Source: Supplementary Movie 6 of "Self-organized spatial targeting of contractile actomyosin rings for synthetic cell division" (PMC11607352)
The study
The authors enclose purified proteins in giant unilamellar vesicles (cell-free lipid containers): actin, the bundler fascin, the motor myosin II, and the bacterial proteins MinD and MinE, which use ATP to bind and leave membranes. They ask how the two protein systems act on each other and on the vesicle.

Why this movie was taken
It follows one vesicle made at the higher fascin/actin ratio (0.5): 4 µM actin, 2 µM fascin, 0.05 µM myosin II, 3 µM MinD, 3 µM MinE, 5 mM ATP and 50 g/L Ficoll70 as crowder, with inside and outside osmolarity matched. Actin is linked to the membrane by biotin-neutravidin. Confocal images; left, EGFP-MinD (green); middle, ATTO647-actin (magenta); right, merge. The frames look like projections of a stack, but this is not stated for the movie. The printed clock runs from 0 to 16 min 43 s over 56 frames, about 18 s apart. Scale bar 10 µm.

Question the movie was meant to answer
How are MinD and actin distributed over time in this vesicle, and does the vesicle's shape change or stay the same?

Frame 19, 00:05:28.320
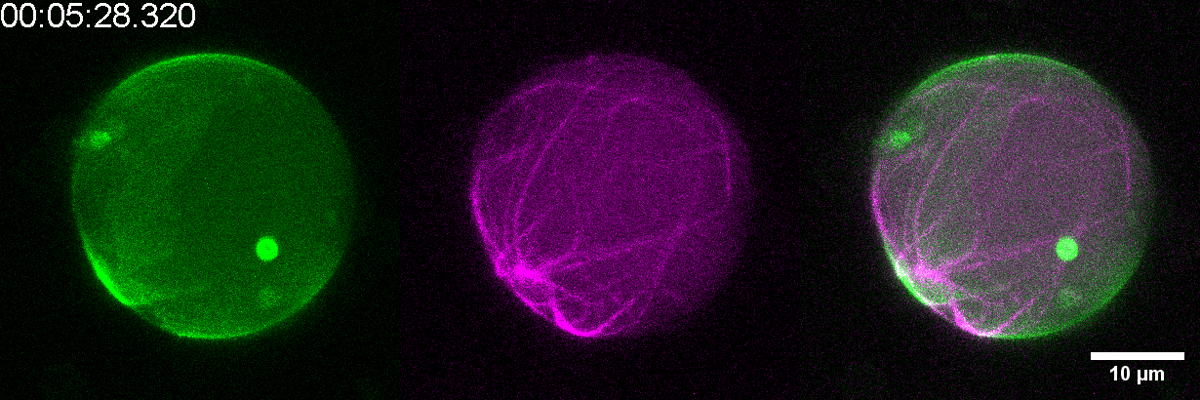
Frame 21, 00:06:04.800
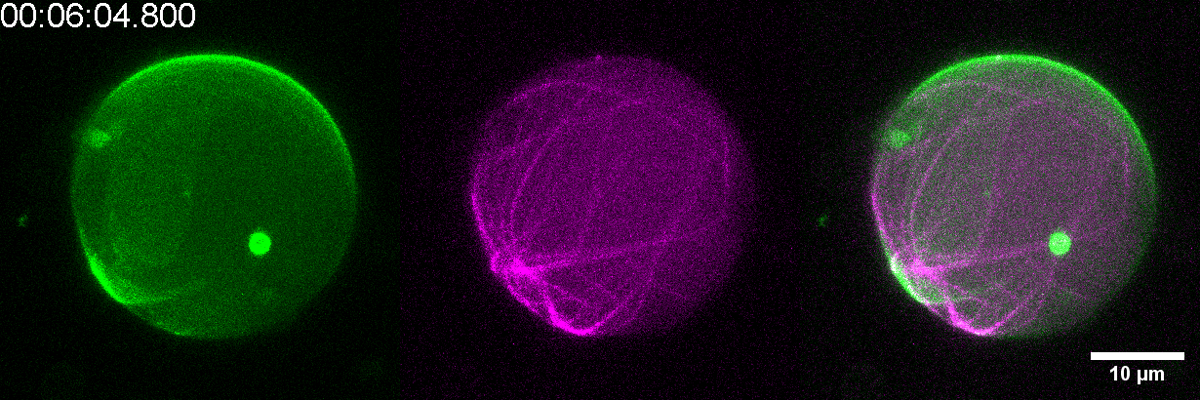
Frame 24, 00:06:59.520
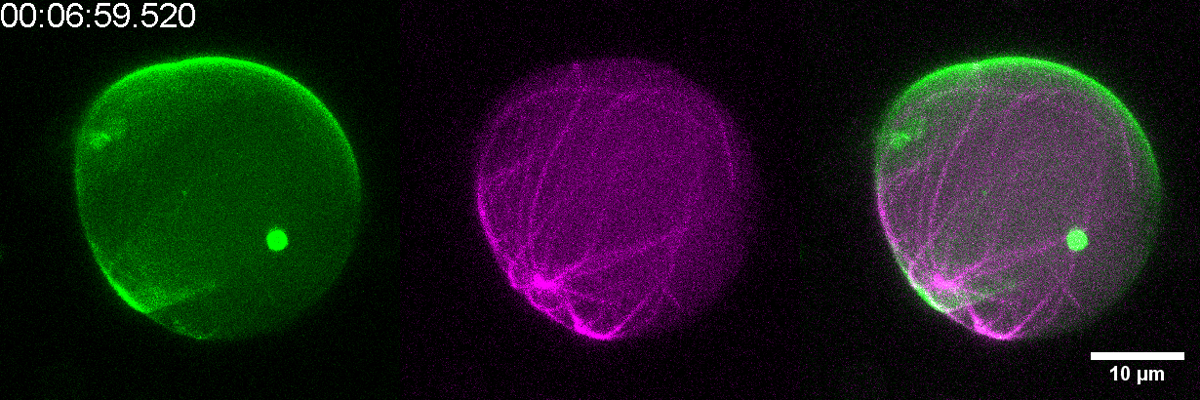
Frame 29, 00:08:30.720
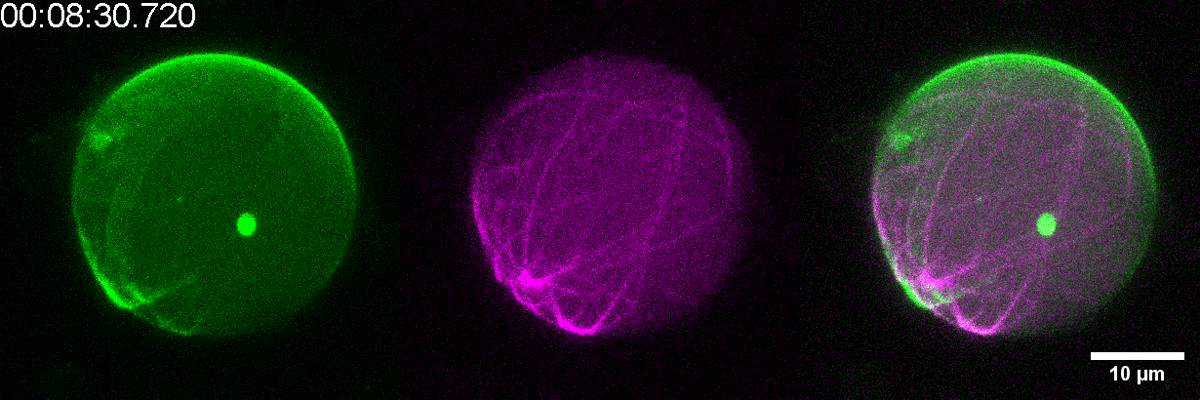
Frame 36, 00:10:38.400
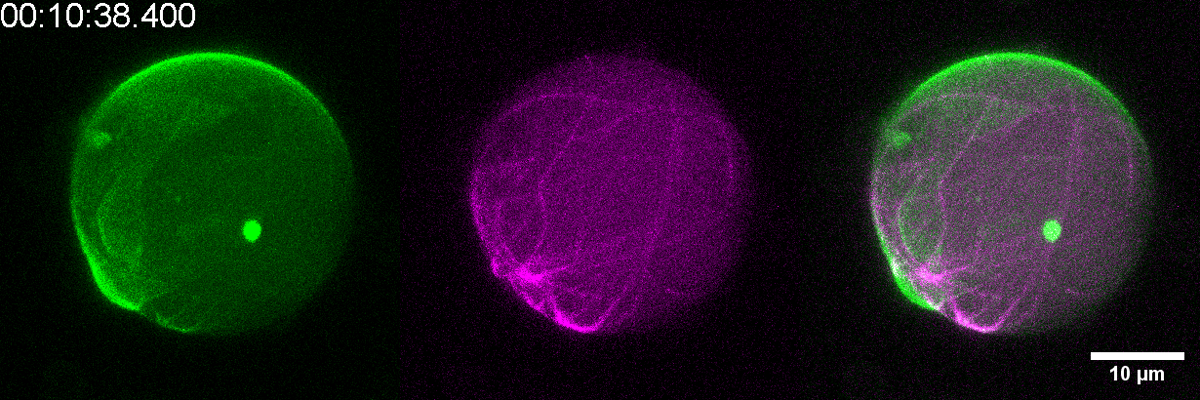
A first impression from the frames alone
MinD sheets stop sharply along actin bundles and cross the face in lanes. Frames: the sheet of 4:34-6:05 and the one of 8:49-10:38 have crisp edges aligned with long actin bundles, and the later rounded patch sits between actin arcs. Established: MinD patterns respond to membrane geometry and to molecular crowding on membranes. Inference: stiff membrane-tied bundles could block lateral spreading, occupy binding area or crease the membrane, thereby steering a reaction-diffusion wave. This would be feedback from actin to MinD, complementing the more usual view of MinD moving other proteins.

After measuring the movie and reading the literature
Actin bundles fence MinD into membrane patches
In this artificial cell, patches of the bacterial protein MinD tend to end along actin bundles tied to the membrane; the paper already proposes this fencing and shows this same vesicle.

The tests that would prove cause, actin-free or untethered vesicles and cutting a bundle, cannot be run on these movies. What follows is association and timing.

The observation is real. MinD forms sheets on the vesicle face whose edges often lie on actin bundles. I detected MinD steps without using actin, then read actin along them. In 24 of 31 frames (16-46) actin contrast beats all 34 rotations of the actin image, averaging 6.7 grey levels against 0.15. Sliding the actin profile sideways agrees: median distance 0.32-0.43 µm against 0.75 µm. It is partial: over the movie 43% of edge pixels sit on actin, against 26% by chance. A start at frame 16 is not supported, because the sliding test sees alignment earlier. One early detector found nothing, but it traced noise and missed edges visible by eye.

Does actin stop MinD, or does MinD sweep actin to its edge? Where a MinD edge is new, actin was already raised 36 s earlier, before any MinD step (1.53 against at most 0.86 when rotated). So the bundles come first on average. Actin is higher still once the edge is there, and on one strip, chosen after viewing, edge and bundle travel 1.6 µm together. Both directions probably operate. Blocked diffusion, occupied binding area and creasing cannot be told apart.

In the five other movies opened, average alignment exceeds chance, but only a minority of frames in Movies 2, 3 and 7 beat every rotation. The timing test holds in Movies 1, 3 and 5 and fails in Movies 2 and 7. Movie 7 has lipid domains whose borders the paper says hold actin. The fence also leaks: in Movie 3 MinD lies across bundles early and ends at one later. The actin channel carries a small offset across MinD edges, 6.5 against 17.6 in MinD, barely correlated, so crosstalk is unlikely.

The finding is already in the paper. It says bundles compartmentalise the membrane, plots MinD plateaus ending at actin peaks, shows MinD rising inside a delimited area, and speculates that bundles are lateral diffusion barriers. Supplementary Fig. 1c is this very vesicle. Earlier work saw MinDE waves carry a negative image of FtsZ filaments. I add only the chance-corrected measure, the timing test and the leak.

One loose end: in Movie 2 MinD stays in one lobe for the last 11 minutes, though the text says oscillation continued. It is one vesicle, and energy depletion could explain it.

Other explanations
1. MinD sweeps bundles to its own edge. For: co-movement in frames 29-35; actin contrast is higher at the edge frame than 2 frames before; the paper reads this sequence as bundles pulled apart. Against as sole cause: actin excess precedes new MinD edges. Contributor very likely; sole cause about 15%.
2. Crease or curvature at the bundle stops MinD or facets the projection. For: blebs and furrows at bundles; small actin-channel offset across edges. No test here separates it from blocking; about 35% as contributor.
3. Lipid-domain borders carrying actin: the paper's reading for phase-separated vesicles, fits Movie 7's failed timing test; under 5% in the main, single-phase vesicle.
4. Crosstalk or slice contours: under 5% for the aligned edges; slice contours in Movies 1 and 3 probably dilute the averages.

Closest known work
Nearest: the source paper PMC11607352 (opened): same vesicle, same idea and the barrier wording. Left as new: only a chance-corrected measure, the timing test, and the leak.
PMC6158289 (opened at passages): on planar membranes MinDE waves carry a negative image of FtsZ-YFP-MTS filaments, read as coupling past immobile obstacles; MinDE is also a moving barrier that carries streptavidin. Same: filaments imprint on MinD. Differs: FtsZ, flat membrane, waves not halted at a bundle.
Openings only, not opened: PMC6117030 (geometry and topography in Min patterns), PMC8175580 (bulk-surface coupling), PMC8050101 (actomyosin rings in vesicles, no MinDE), PMC5500227 (cortical actin compartments in cells).

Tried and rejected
Low-threshold Canny with ridge distance: null but failed its control by eye. Edges without a step requirement: picks up MinD lines on bundles; replaced. Automatic edge tracking over all of frames 23-46: jumps between edges, with negative or no correlation (-0.78, -0.41, -0.13), good only in frames 29-35 (rows 215-225) and 27-37 (rows 165-195). Backward tracking of a bundle before frame 22 lost it. Onset at frame 16: not upheld. Timing test: failed in Movies 2 and 7.

